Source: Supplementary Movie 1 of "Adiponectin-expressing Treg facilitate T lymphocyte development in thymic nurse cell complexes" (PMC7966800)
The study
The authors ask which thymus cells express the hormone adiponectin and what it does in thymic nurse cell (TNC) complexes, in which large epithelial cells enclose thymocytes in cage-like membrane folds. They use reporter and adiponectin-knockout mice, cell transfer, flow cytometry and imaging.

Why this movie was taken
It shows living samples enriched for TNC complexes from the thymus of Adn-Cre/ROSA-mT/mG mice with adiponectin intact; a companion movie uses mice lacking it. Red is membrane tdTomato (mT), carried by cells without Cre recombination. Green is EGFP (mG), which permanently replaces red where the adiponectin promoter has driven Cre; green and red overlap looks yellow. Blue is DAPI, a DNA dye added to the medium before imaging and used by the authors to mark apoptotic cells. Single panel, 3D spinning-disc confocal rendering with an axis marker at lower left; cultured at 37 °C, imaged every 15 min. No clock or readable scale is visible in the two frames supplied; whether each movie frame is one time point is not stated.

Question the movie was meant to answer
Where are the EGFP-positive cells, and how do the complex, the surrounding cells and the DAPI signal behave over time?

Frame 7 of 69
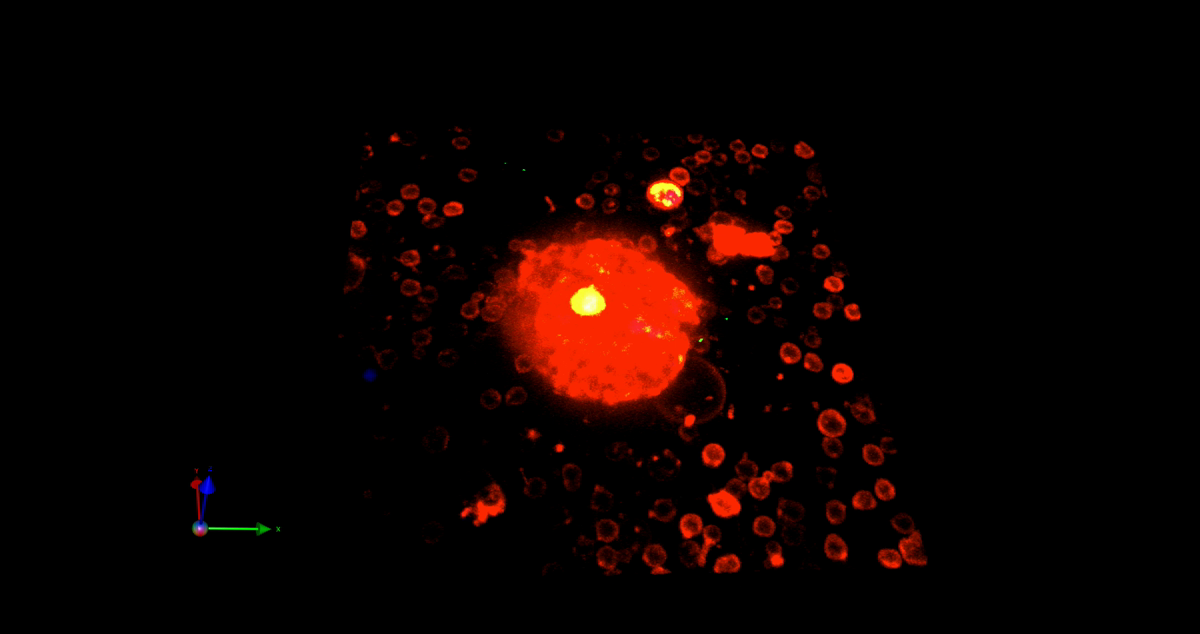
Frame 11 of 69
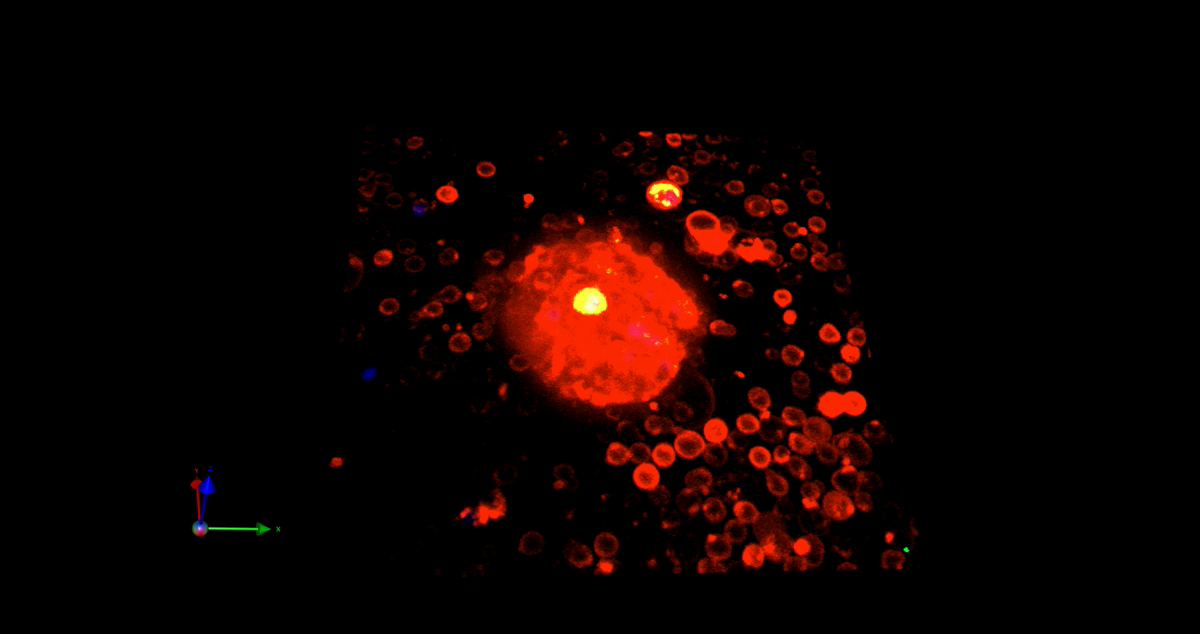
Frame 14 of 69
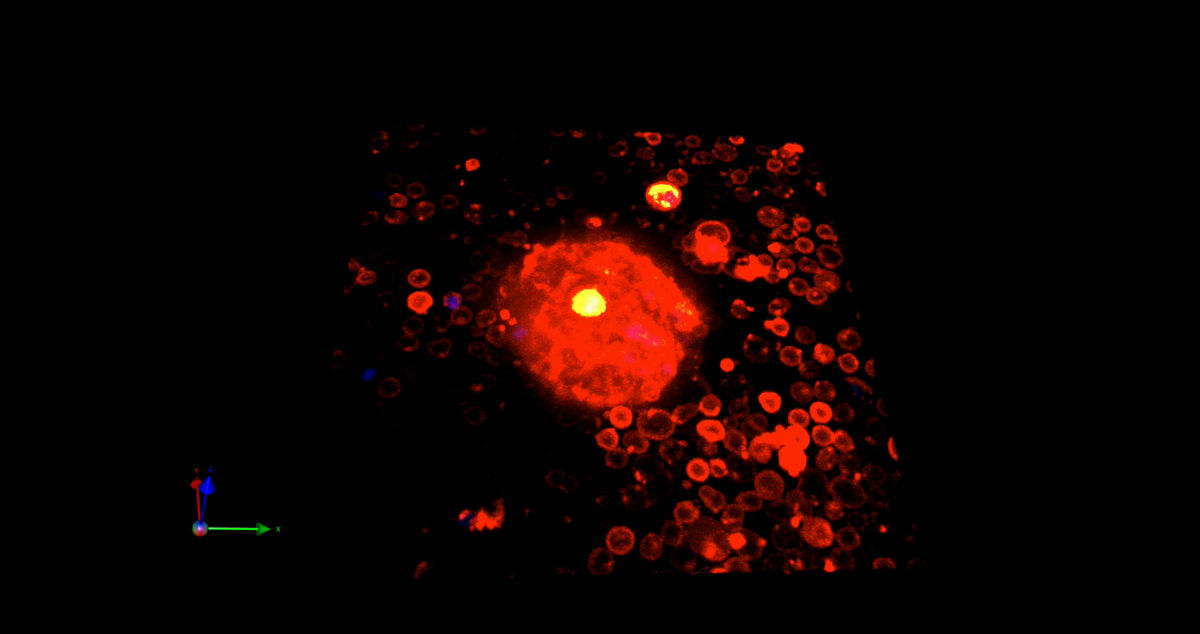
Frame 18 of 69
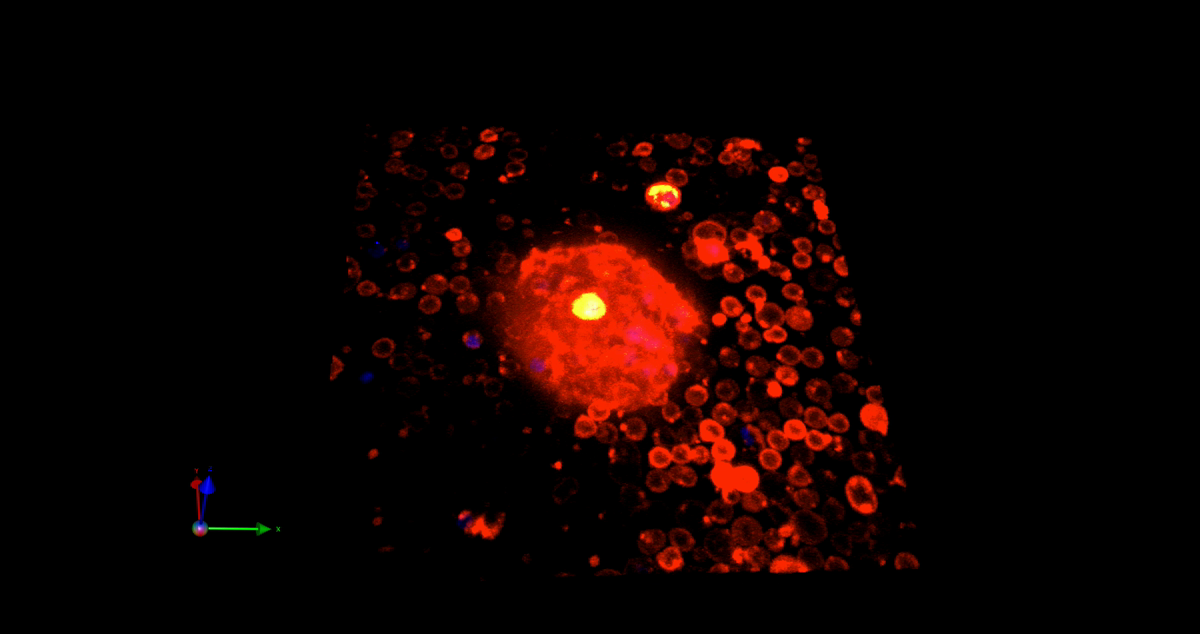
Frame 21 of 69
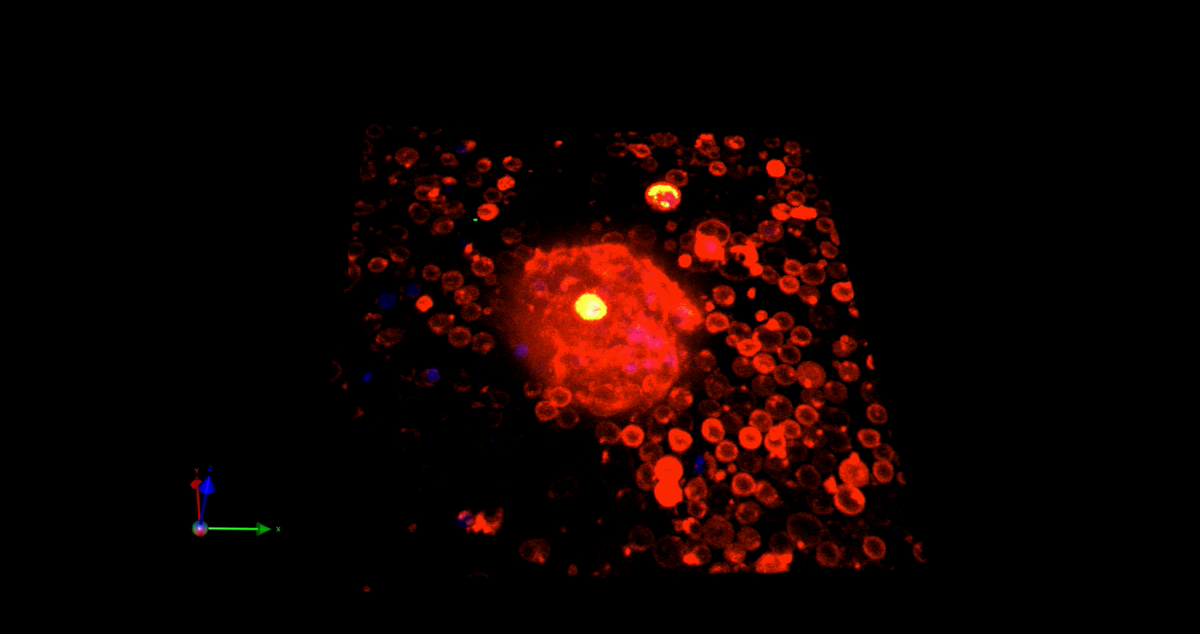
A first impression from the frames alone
The large EGFP-positive cell gains DAPI before almost everything else, then its DAPI body dims while EGFP stays. Frames show a compact DAPI body developing within the EGFP outline in the first few frames, when the rest of the complex is nearly DAPI-free. It later dims until it cannot be separated from its surroundings, while the EGFP shape stays put. A permeable nucleus normally stays stained, so fading suggests chromatin degradation, bleaching or movement in depth. Inference: the labelled cell may already have been dying at isolation, or a dead cell may lie over it. If it is the complex's adiponectin-lineage cell, its early loss could matter for the neighbours that follow.

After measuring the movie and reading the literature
Green-labelled thymus cell takes dead-cell dye early
In one movie of one thymic nurse cell cluster, the single large green-and-red cell takes up a dead-cell DNA dye in the first few frames and then loses about half of it, and the one similar cell outside the cluster does the same, so both were probably dead or dying when imaging began.

Two things cannot be tested here and come first: there is no z-stack to show that the DAPI body lies inside the green-and-red (yellow) cell, and no Cre-negative reporter complex to show that the cell is truly of the adiponectin lineage. The evidence is one complex in one movie.

What is seen: the one large yellow cell of the complex gains DAPI in the first frames. Saturated yellow carries a false blue floor, calibrated on DAPI-free yellow in the companion movie. Above it, a compact body climbs from 13 to 143 over frames 1-6, reaches about 150 and halves by frame 36. The nucleus-free rim stays flat while the body rises, so bleed-through is not the source. The body keeps its offset from the cell over frames 3-30, but a reference nucleus in the complex also shifts, so this does not place the body inside the cell.

The claim that EGFP stays fails as a measurement: green is saturated until about frame 22, then its area and intensity fall. Only the position is stable.

The most informative comparison is the one other large yellow cell, lying outside the complex. It gains DAPI in the same frames and fades on a similar curve. So 2 of 2 large yellow cells in this movie stain early, and being in the complex is not required. In the knockout movie 0 of 2 yellow objects stain, but almost nothing there does.

Fading has mixed evidence. A free nucleus fades to nothing and shrinks fivefold, which suggests chromatin breakdown. Yet only 3 of 12 early tracks fall below half their peak, all outside the complex; 0 of 8 inside do so by the whole-track measure, where the complex brightens underneath. Chromatin loss and bleaching both remain open.

Identity is uncertain too. The cell stays red while the complex dims more than twofold, and the isolated yellow cell has granular green inside a red rim, unlike membrane EGFP. An autofluorescent phagocyte or dead debris is a live alternative.

The paper's Fig. 2c appears to show this complex without DAPI; its text discusses DAPI only as a difference between genotypes. Death of isolated nurse-cell thymocytes in longer culture is long known. Nothing measured links the neighbours' later staining to this cell.

What remains is a caution: the EGFP-positive cell shown as the example was probably dead or dying as imaging began. Raw z-stacks, Cre-negative complexes and a far-red dead-cell dye would settle it.

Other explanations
1. Green-to-blue bleed-through or rendering as the cause of the rise: under 3%; explains only the constant floor.
2. Photobleaching as the main cause of fading: about 35%, can coexist with chromatin loss. For: complex red falls 248 to 105 and green falls too; objects present longest have most exposure. Against: 0 of 40 later-starting nuclei fall below half and most brighten through the same frames, so detection is not failing overall; the free nucleus shrinks. No bleaching control.
3. A dead cell lying above or below the yellow cell: about 20%. The fixed offset does not exclude it, because the whole complex moves together. Against: 3.3% footprint, and in the isolated yellow cell the DAPI patch also fills a gap in the green.
4. Movement in depth: about 10%; untestable in a projection.
5. Identity: an autofluorescent or debris-laden phagocyte, or dead debris, instead of an adiponectin-lineage thymocyte: about 40%, compatible with the best explanation. It remains red at 228-250 while the complex dims to 105; the isolated yellow cell has granular green inside a red rim, unlike membrane EGFP; Movie 2 has similar yellow patches. Against: the authors' sorted EGFP+ cells are mostly CD45+ CD4+. No Cre-negative movie.
6. Its death drives its neighbours' death: no evidence. Isolated nurse-cell thymocytes die in culture anyway; Lahoud et al. avoided incubation beyond 7 h for this reason.

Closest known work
Nearest opened: PMC2275925, Lahoud et al. 1993 (passages): isolated mouse TNC release thymocytes in 5-7 h and longer incubation was avoided because of thymocyte death. Same kind of isolated complex and loss of viability in culture; no live DNA dye, no EGFP, no single-cell time course. Left as new: one EGFP/tdTomato-positive cell staining first and then dimming, a single case. PMC7966800 (source, opened in part): same movie, general DAPI rise only. PMC3660248 (passages opened): two-photon imaging in thymic slices; thymocytes often engulfed before chromatin and membrane permeability change; no isolated TNC. PMC9754631 (keyword search inside, no match): thymic macrophages, a lead for identity only. PMC8289853 (search listing only, not opened): dyes for membrane permeabilisation after death. Seven searches of titles and abstracts of open papers found nothing closer.

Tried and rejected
First bystander window was misplaced, then corrected to (190,656) in a check. Rejected: bleed-through as the source of the rise; overall failure of illumination or DAPI detection; uniqueness of the complex's yellow cell; 'EGFP stays' as a measurement. Withdrawn: co-movement as proof that the body is inside the cell (the complex moves too), and fading as a general property of early-stained nuclei (0 of 8 early tracks inside the complex fall below half). The bystander's late residual (about 35) is inside the artefact range of Movie 2 (up to 42), so its end level is not interpretable. No identical consecutive frames. Movie 2 set aside as a control because DAPI is almost absent there.

